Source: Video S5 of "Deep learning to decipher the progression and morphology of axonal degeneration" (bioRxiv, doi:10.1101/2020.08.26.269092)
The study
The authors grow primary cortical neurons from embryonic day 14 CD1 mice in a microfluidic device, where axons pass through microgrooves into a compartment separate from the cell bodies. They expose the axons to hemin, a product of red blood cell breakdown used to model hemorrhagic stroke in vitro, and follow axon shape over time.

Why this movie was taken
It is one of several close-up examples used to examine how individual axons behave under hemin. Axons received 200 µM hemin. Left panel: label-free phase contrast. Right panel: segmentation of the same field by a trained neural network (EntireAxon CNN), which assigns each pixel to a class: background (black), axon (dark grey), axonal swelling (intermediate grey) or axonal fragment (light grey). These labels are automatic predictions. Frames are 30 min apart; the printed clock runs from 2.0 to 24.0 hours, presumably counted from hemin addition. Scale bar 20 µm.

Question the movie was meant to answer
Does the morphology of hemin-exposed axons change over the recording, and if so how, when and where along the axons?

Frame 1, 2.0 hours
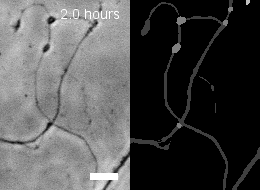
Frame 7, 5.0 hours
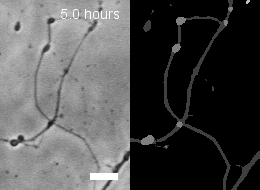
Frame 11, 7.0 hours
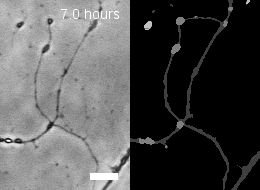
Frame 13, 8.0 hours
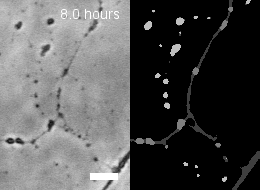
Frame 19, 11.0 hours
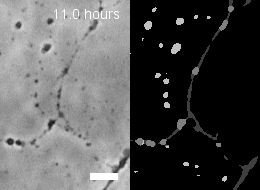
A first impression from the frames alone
Round bodies travel toward the junction before collapse and may be retraction bulbs of one strand. A round dense body appears on this small bundle by 3.5 h and shifts toward the junction. A second enters by 4.5 h and lies beside it by 5.0 h, having covered about 8 µm in half an hour. Around the same time the bundle's strands part and the shaft then looks thinner. Sliding swellings is one reading. Another is that one strand has snapped outside the field and its end is recoiling as a bulb. That would mean some hemin-treated axons retract early, while the later breakup happens in place.

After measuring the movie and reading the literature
Two bodies slide along axons before breakup
In one movie of hemin-treated axons, two round bodies slide about 9 to 14 µm along a small axon bundle and stop side by side hours before the axons break up; the images cannot tell whether they are swellings moving along the bundle, which fits somewhat better, or the recoiling ends of snapped axons.

The deciding tests, membrane continuity on each side of the bodies and a view left of the frame, cannot be run on these files. So the motion is confirmed and its nature is open.

Hemin-treated axons in this movie break up in place at 7.5 h. Before that, 2 of 2 round bodies on one small bundle move toward the junction and stop. The first touches the frame edge at 3.0 h and creeps to rest by 5.0 h in steps of at least 10 µm, then 2.9, 0.7 and 0.7 µm. The second covers 8.6 µm between 4.5 and 5.0 h, stops beside the first, then moves back about 6 px. Drift is under half a pixel. The strands part at 3.0-3.5 h and look rejoined by 4.0 h, with the first body and not the second.

Are they recoiling ends of snapped strands? A bulb should leave a thinner bundle behind and an unchanged one ahead. Depth behind falls 32% and ahead 13-14%, while three neighbouring axons show no matching fall. But the fall is gradual, begins before the first body has crossed, and sits in six pixels beside the frame edge. No break is visible for either body.

Two movies calibrate the test. In Video S8, the authors' transport example, one body moves about 34 µm and the shaft behind keeps its depth, 36.3 to 34.1; yet another stretch there falls 23%, so falls of this order are weak evidence. In Video S4, one body passes a stationary knot and depth behind drops 67% while ahead it is unchanged. That one event fits a strand retracting within a bundle, or local collapse behind a moving body.

I favour mobile swellings, 60%: shaft is visible on both sides of both bodies and the second reverses. A neighbouring strand could supply that shaft, and size is constant for only three frames. Strand recoil gets 25%, loose debris 12%. In vehicle Video S1, one spot on the one axon tested also moved roughly 9 µm, so hemin-specificity is not shown. Cause and any link to breakup are untested.

The source defines transport degeneration as swellings of constant size moving along the axon, and its Figure 6 shows these two bodies without arrow or comment. The nearest paper, its published version, uses the same categories. Parting and rejoining of shafts is known zippering. What is new is small: an unremarked case of a named pattern, and one S4 event worth filming faster with sparse membrane label.

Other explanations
1) Recoiling end of one or two strands snapped outside the field, about 25%. For: fast first step then decaying steps; transient bowing of strands ahead at 3.0-3.5 h; 32% thinner behind; three neighbouring axons without such a fall. Against: no break seen (0 of 2); backward motion of body 2; thinning gradual and begun before body 1 crossed; the strand ahead also fell 13-14%; in S8 a stretch ahead of moving swellings fell 48.1 to 37.0 (23%) without any body leaving a lost strand, so a 32% fall is weak evidence. If S5 is oriented like S4 and S9, with the straight boundary at left (inferred), motion is away from the somata, so it would be a distal stump, not proximal die-back. 
Calibration in S4, 1 event: a ringed body runs along a bundle at 4.5-5.5 h and passes a knot that stays put; depth behind drops 55.6 to 18.4 (67%) and, further on, 47.8 to 18.4 (62%), while ahead it stays 46.9 to 48.5. Knots and a thin beaded line persist behind (30-38 px window about 69 to 40), so local collapse of the shaft behind the body is also possible there. 
2) Loose debris or blebs rolling on the bundle, about 12%. For: round, haloed, off-axis. Against: they deform into spindles at 7 h and stay in line afterwards. 
3) Drift, focus or decoding artefact, under 3%. Focus change explains only the bright centre of body 2 at 7.0 h. 
Ordinary zippering (PMC5478281) can explain the strand parting and rejoining whatever the bodies are.

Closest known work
Nearest: PMC8534012 (opened by passages), the published source, Cells 2021: transport degeneration covers moving swellings of constant size. What is left as new is only that this granular example also holds 2 such bodies, with kinematics, and that the 1 S4 event may be a strand retracting within a bundle. 
PMC5478281 (opened by passages): axon shafts zip and unzip with tension; same parting and rejoining, but olfactory explants, no toxin, no swellings. 
PMC7508847 (opened by passages): spheroids after axotomy; no travelling body in the passages read. 
PMC11581001 (abstract opening only): spheroid disappearance in zebrafish nerve injury. 
PMC7886671 (abstract opening only): rapid reversible varicosities. 
Retraction bulbs at axon tips are established knowledge and are named in the source introduction. My searches for a bulb running along a fascicle gave no match, within openly licensed titles and abstracts only.

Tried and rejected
Template matching of S5 into S4, S1 and S9 at several scales and flips, to see left of the frame: best scores 0.2 to 0.37, no match. First blob threshold merged the two bodies, replaced by LoG. Fixed-column integrated darkness was noisy and halo-affected; path-integrated darkness also scattered widely, so peak depth was used. Local-SD tracker in S4 jumped between objects, replaced by the kymograph. Video S7 could not be opened, limit reached. Rejected: that the strands part around the time of the second body. Withdrawn from my first draft: that S1 shows no comparable motion (one spot moved about 9 µm), and that size is constant throughout.

